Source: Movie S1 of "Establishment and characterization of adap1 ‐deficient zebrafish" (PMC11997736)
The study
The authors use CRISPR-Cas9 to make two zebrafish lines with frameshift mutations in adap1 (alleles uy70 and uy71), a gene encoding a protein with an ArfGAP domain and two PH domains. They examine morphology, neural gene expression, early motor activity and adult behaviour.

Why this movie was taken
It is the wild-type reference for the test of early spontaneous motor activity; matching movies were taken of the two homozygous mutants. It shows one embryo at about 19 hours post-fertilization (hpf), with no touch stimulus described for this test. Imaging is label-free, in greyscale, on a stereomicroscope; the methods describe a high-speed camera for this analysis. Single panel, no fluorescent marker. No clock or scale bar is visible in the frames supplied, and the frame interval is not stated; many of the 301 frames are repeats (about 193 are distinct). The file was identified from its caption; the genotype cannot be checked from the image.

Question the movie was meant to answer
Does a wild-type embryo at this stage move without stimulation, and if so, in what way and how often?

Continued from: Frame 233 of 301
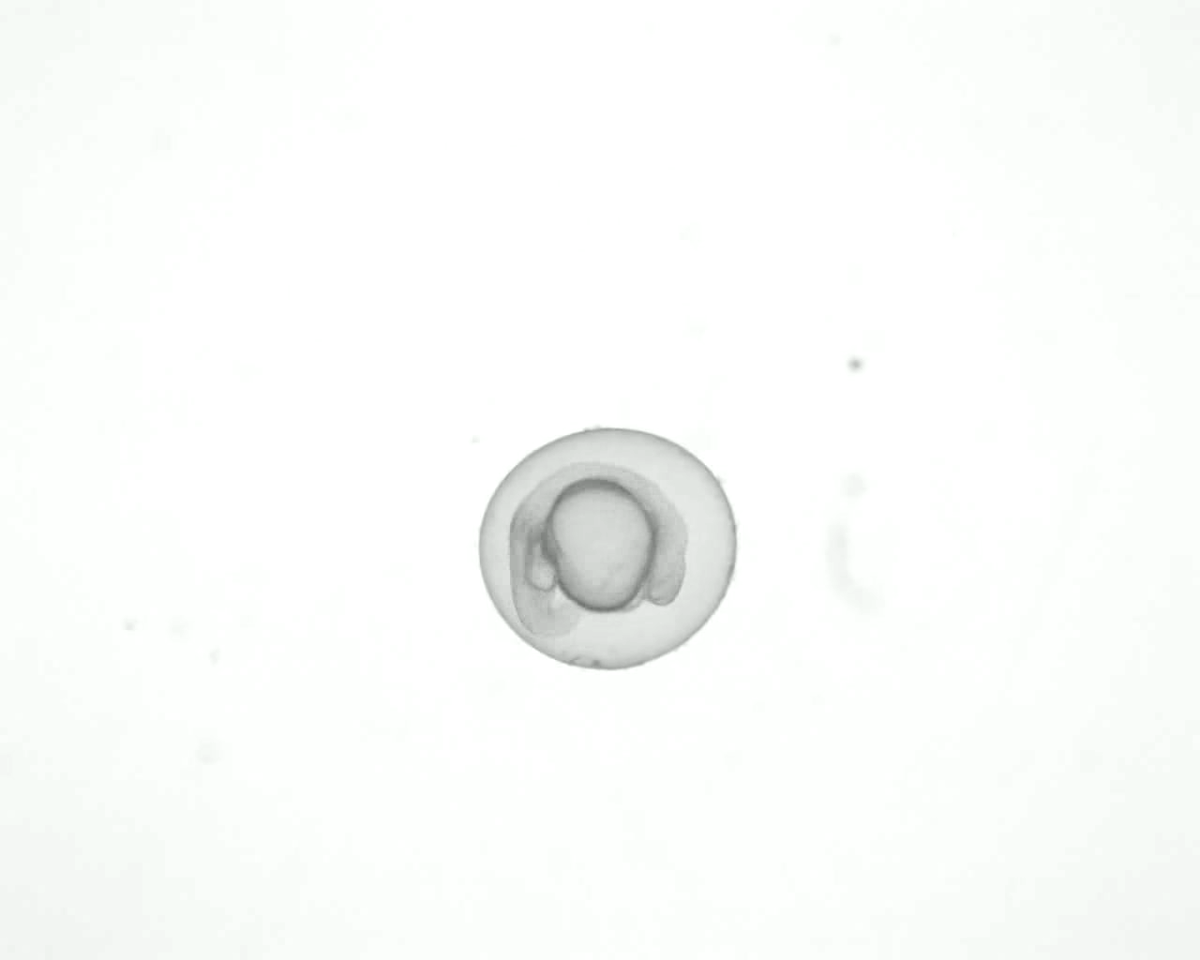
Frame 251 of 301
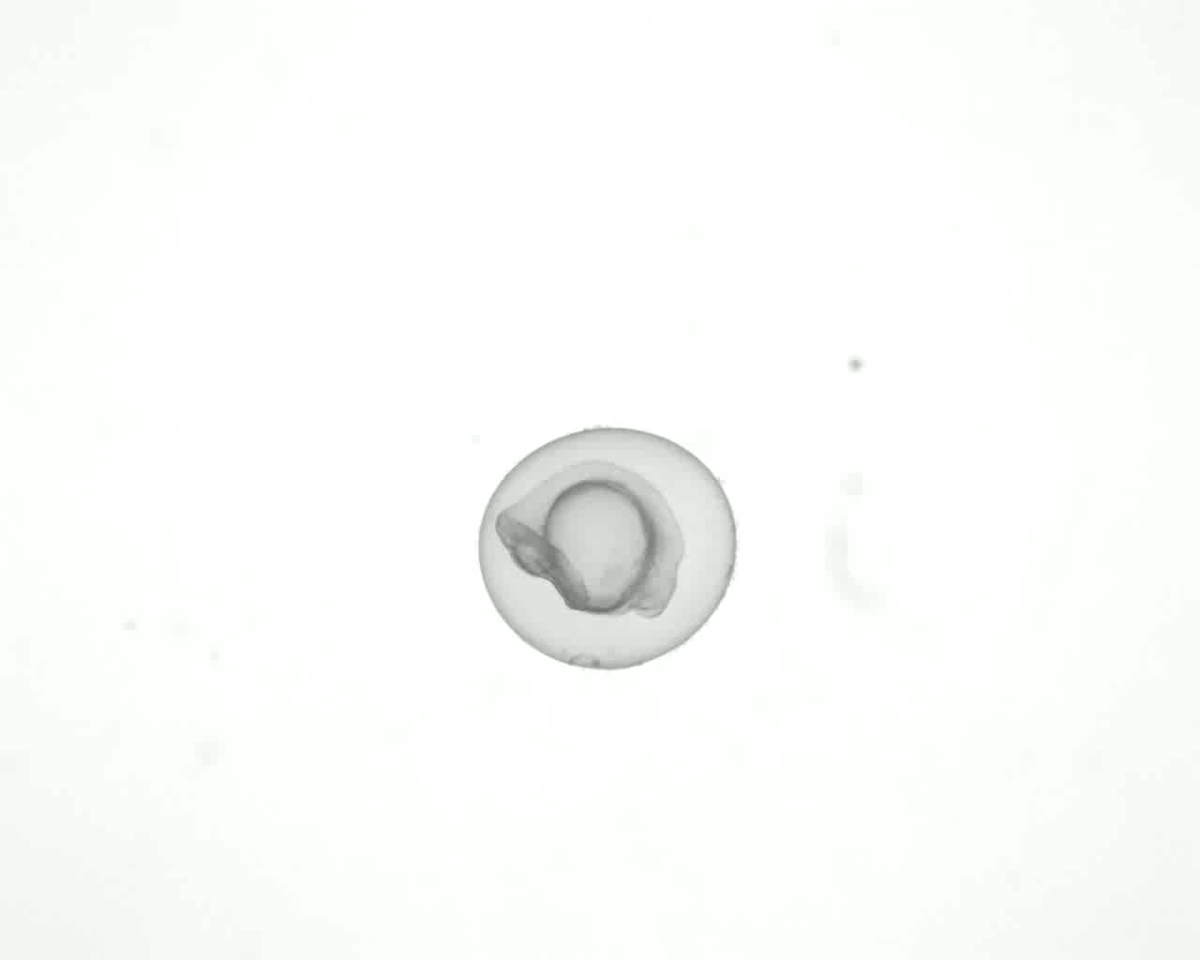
The embryo completes a seventh strong bend, confirming the fold hinted at in frame 233, and then lets it go slowly. By frame 236 the broad tail arc has collapsed into a dense, narrow band overlapping the yolk extension, too far past the open posture for elastic recoil alone. The head rolls over the yolk at the same time, probably in counter-rotation. This matches the first, third and fifth coils, so the two postures still take strict turns, as left-right alternation predicts.

From frame 236 to 251 the tail stays dense while it sweeps in against the yolk's rim and the trunk bend edges toward the chorion, with most of the drift early. Probably the motor neuron burst has ended and tension in the somite muscle is decaying, though weak residual firing could also sustain the fold. The tail has not reopened by frame 251, so nothing yet shows the opposite side firing.

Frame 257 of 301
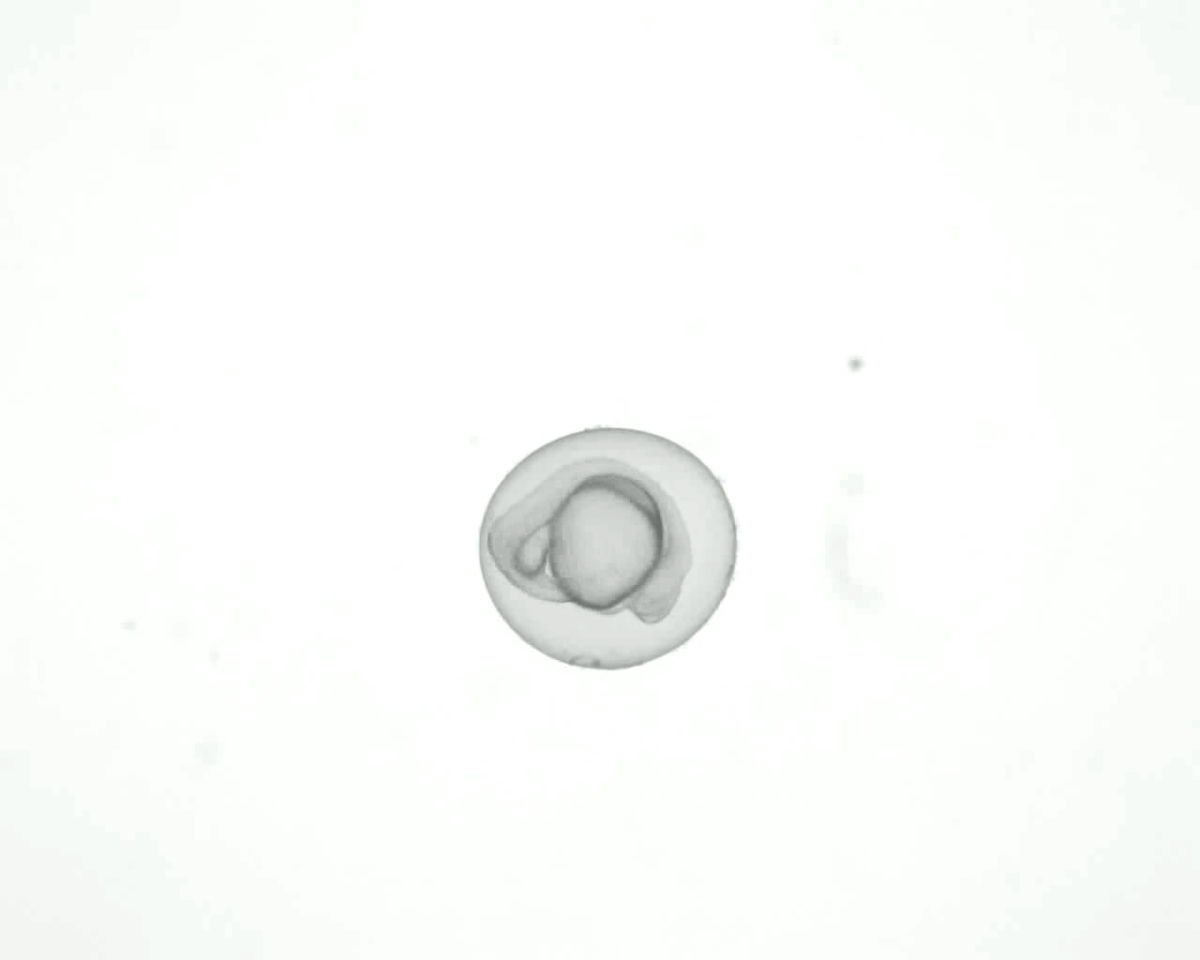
The embryo reopens its seventh coil, first slowly and then abruptly, probably as motor neurons on the opposite side of the cord begin an eighth burst. Through frame 254 the tail stays folded and loosens only a little, as expected if tension in the somite muscle is still decaying. It starts to broaden in frame 255, a gap opens beside the yolk in frame 256, and by frame 257 it is a wide arc with the yolk extension plain inside it.

The trunk bend moves toward the chorion as the tail opens, rather than away from it, so spring-off from the shell is a poor explanation for how this reversal starts, although contact out of the plane cannot be excluded. Elastic recoil of the notochord could still contribute.

A dark crescent also widens along the yolk's rim beneath the anterior trunk by frame 257. The anterior trunk may be starting to cross the yolk, as in the even-numbered bends, but body roll could look similar, and an eighth bend is not yet established.

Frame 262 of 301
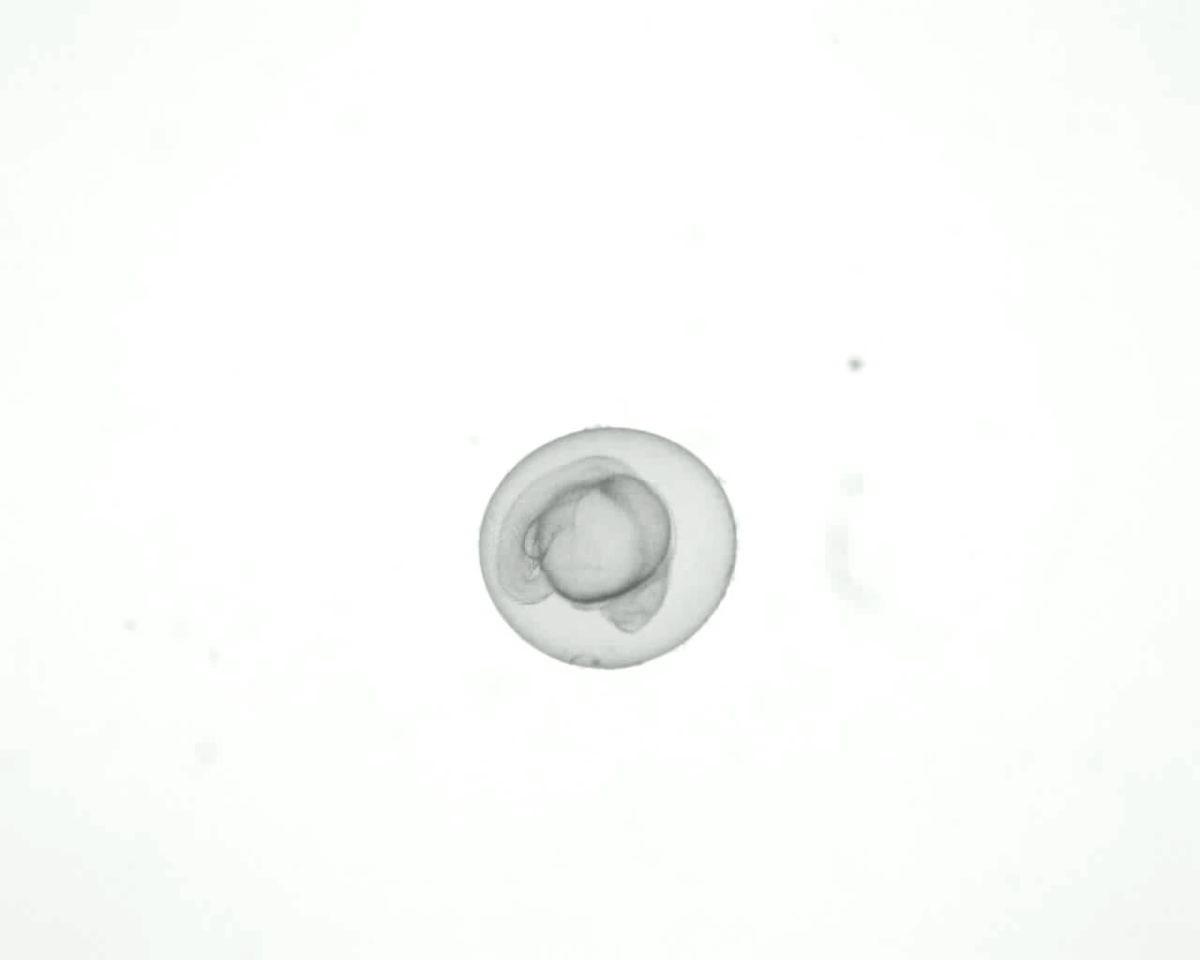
The embryo carries its reopening into an eighth strong bend, so a new contraction of the somite muscle now explains the swing better than notochord recoil alone. The trunk stays close to the chorion to about frame 260 and draws away by frame 262. Meanwhile its anterior part slips off the yolk's outer rim, confirming that the crescent at frame 257 was the start of its crossing. By frame 262 a dark band crosses the yolk and the tightening tail covers most of the yolk extension, so the bend may still be building. The head turns with the trunk, probably as passive counter-rotation.

The posture matches the other even-numbered bends, making eight in strict turn, as left-right alternation predicts. In other recordings, motor neurons opposite the coiling side receive glycinergic bursts, but these do not drive coiling (PMC4179717) and join the activity only by 20 to 21 hpf (PMC3525839). Their part in this turn-taking is therefore uncertain.

Fine yolk creases return beside the bent trunk by frame 262, as in the fourth and sixth bends, supporting reversible buckling of the yolk's covering layers.

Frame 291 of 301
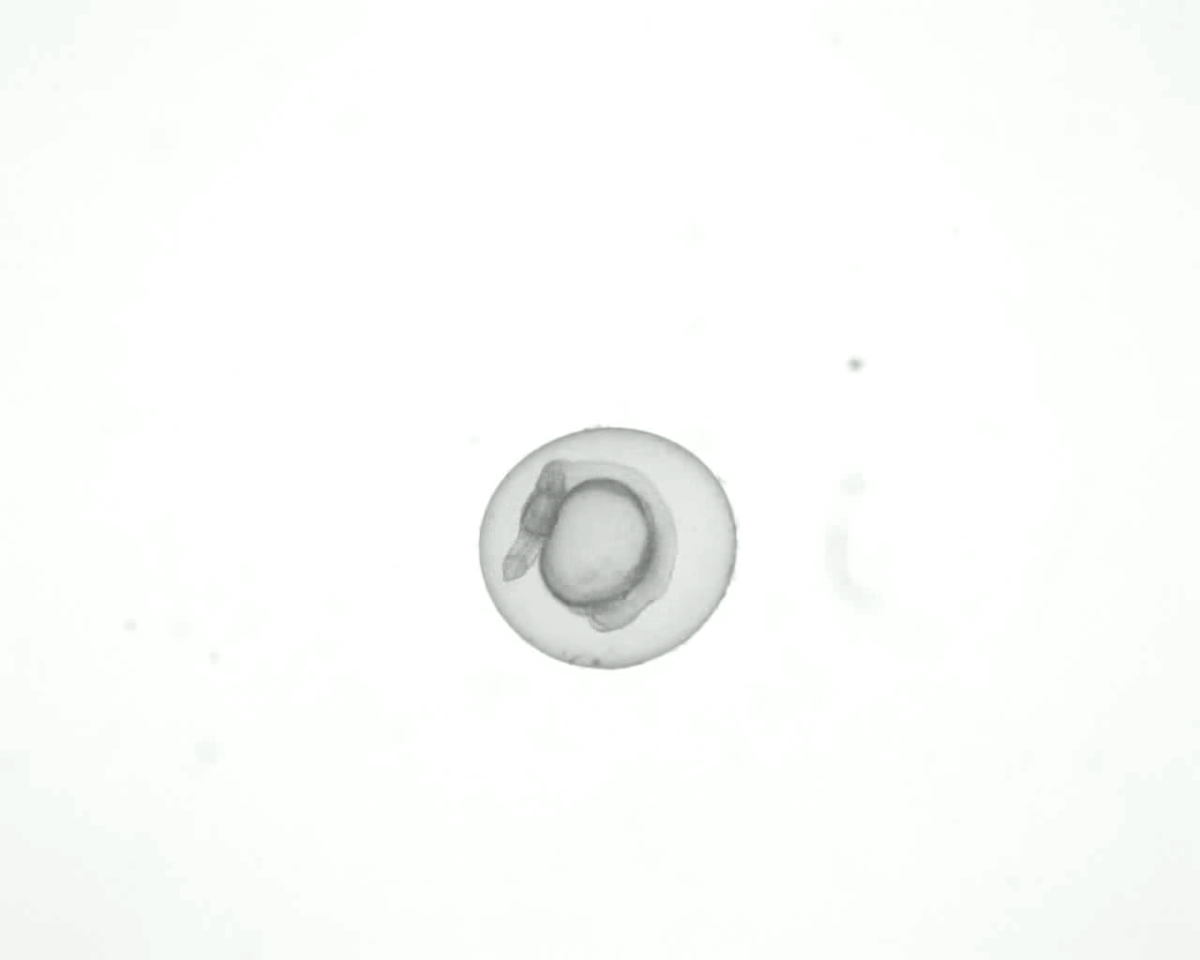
The embryo peaks in its eighth bend, relaxes slowly, then reverses into a ninth, so its spinal circuit is still cycling without any visible stimulus. The contraction was still building at frame 262: by frame 267 the tail has narrowed to a blunt tip, and it holds to frame 272. Through frame 281 it loosens and the trunk bend sags toward the chorion, as the somite muscle probably loses tension. By frame 286 the tail is a broad arc and the trunk is leaving the yolk; by frame 291 the tail is a dense folded band, well past the open posture, which points to a new contraction.

From the third bend on, successive fast swings come about 24 to 32 frames apart. The wait is about 24 to 26 frames after an odd-numbered swing and 30 to 32 after an even-numbered one. Such regularity fits a pacemaker: in other studies, persistent sodium current in ipsilateral caudal interneurons makes them burst rhythmically and likely drives coiling (PMC3525839). Nine bends in strict turn strengthen left-right alternation, but without a frame interval their rate stays unknown.

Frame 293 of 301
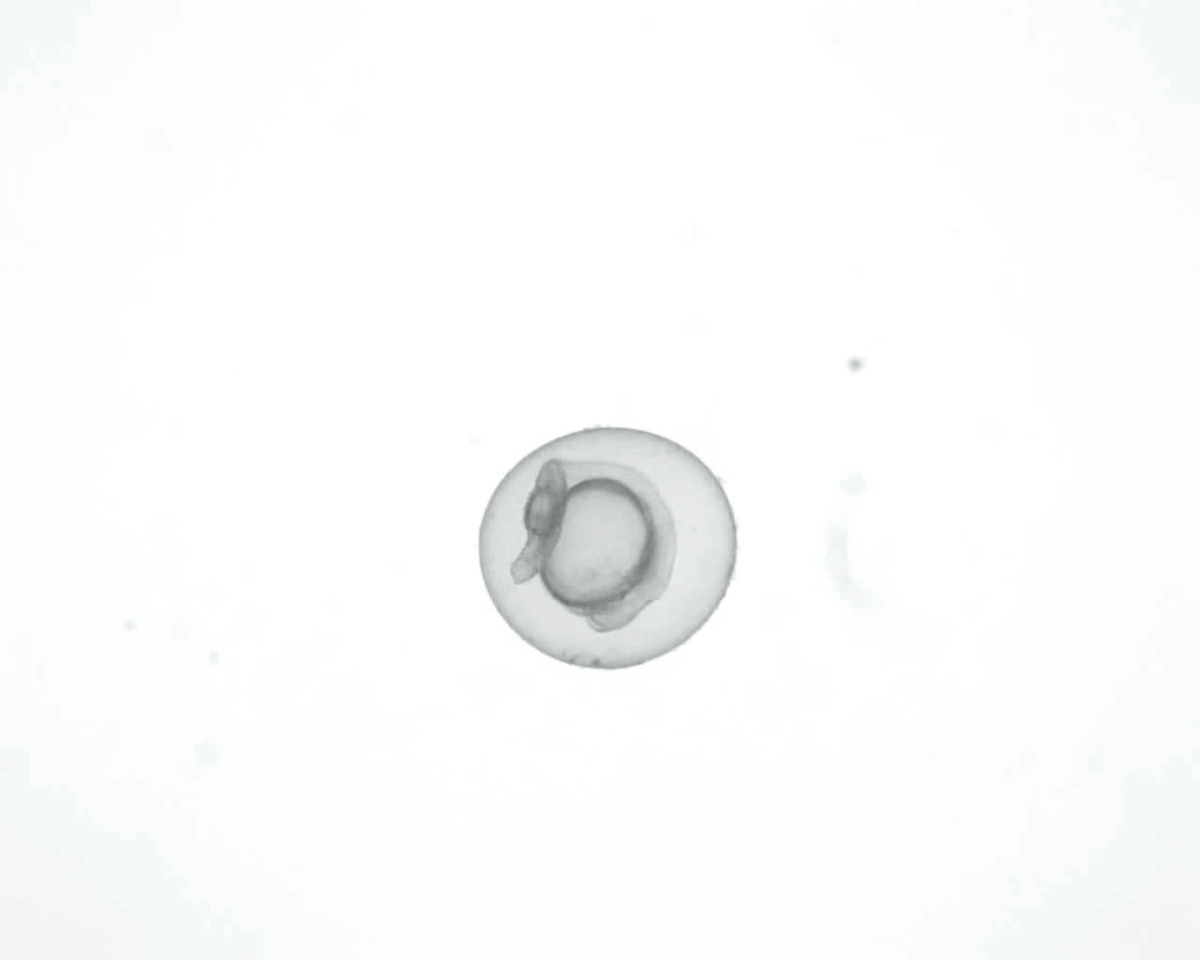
The embryo has finished the fast part of its ninth coil and is now close to the peak, with the tail still folded and making only small adjustments. From frame 291 to 293 the tail draws in a little toward the yolk and narrows where it emerges below the yolk extension, whose rounded outline now shows clearly across the fold. The head and yolk barely move, so the large counter-rotation has ended.

Probably the last part of the motor neuron burst is still tightening or twisting the tail. The same inward movement could instead be the start of the slow drift that followed earlier odd-numbered coils, as tension in the somite muscle begins to fall. Two frames cannot separate these, since both would carry the tail toward the yolk. The tail has not begun to reopen, so there is no sign yet of a burst on the opposite side.

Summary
The embryo moves by strong, slow-ending bends inside its chorion. In other studies, coupled spinal interneurons and primary motor neurons fire together in bursts, and acetylcholine released onto one side's somite muscle bends the body that way. The movie shows only the resulting movement.

After a nearly quiet start, in which the whole egg rocks gently, the embryo makes nine strong bends, peaking near frames 42, 77, 124, 154, 180, 211, 236, 267 and 293. Each builds within a few frames, then eases slowly, probably as firing stops and muscle tension decays, before the next reversal. One hold, after the second bend, is much longer and contains only a small flick of the tail tip at frames 93 to 96. Odd-numbered bends fold the tail into a dense band; even-numbered ones carry the trunk across the yolk. This strict turn-taking fits left-right alternation. Refractoriness is a possible basis; commissural inhibition is less certain, because glycinergic bursts join the activity only by 20 to 21 hpf (PMC3525839). The head and yolk counter-roll passively, and the yolk's covering creases temporarily in at least the fourth, sixth and eighth bends. The ninth bend is still folded at frame 293. Real times are unknown because the frame interval is not given.

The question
The movie answers partly. It clearly shows that this embryo moves without visible touch. The egg's rocking, about one cycle per 11 to 12 frames, suggests that the dish had been disturbed earlier, so the first bends could have been prompted. The rocking largely fades by about frame 150, yet the bends continue at the same pace, which favours spontaneous activity. The manner is also clear. Two postures alternate, as at frames 42, 124, 180, 236 and 293 versus frames 77, 154, 211 and 267, each reached quickly and released slowly. Side-to-side alternation is the likely reading, but body roll hides which side contracts. Frequency is answered only in frames: nine strong bends in 301, with fast swings about 24 to 32 frames apart except for one gap of about 54. The unknown interval prevents a rate per minute; in other work coiling reaches about 1 Hz at most (PMC8492062). One embryo, with unverified genotype, cannot define the wild-type range.

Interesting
First, the embryo turns about halfway around inside its chorion, its head advancing the same way at frames 1, 108, 175, 233 and 293, while marks on the chorion stay in place. Unequal bends or chorion contact could ratchet it. I am confident of the turn, not the cause. Tracking many embryos, with and without chorions, would test this.

Second, the beats are unequal. The swing out of an odd-numbered posture follows after about 24 to 26 frames, and the swing out of an even-numbered one after about 30 to 32, setting the long gap aside. One side of the cord may recover sooner, or chorion contact may hasten one reversal. Confidence is moderate for the pattern and low for the cause. Dorsal imaging of dechorionated embryos, with paired motor neuron calcium imaging, would decide.

Third, the one long gap is about twice the usual interval, and the tail-tip flick falls near its middle, where a beat was due. The head, yolk and main trunk hardly move, so probably only the most caudal somites contracted in a weak burst. The next strong bend still takes the odd-numbered posture, so the missed beat did not shift the turn-taking. It is a single case, so chance remains possible. Long recordings with motor neuron calcium imaging would show whether weak bursts fill such gaps.

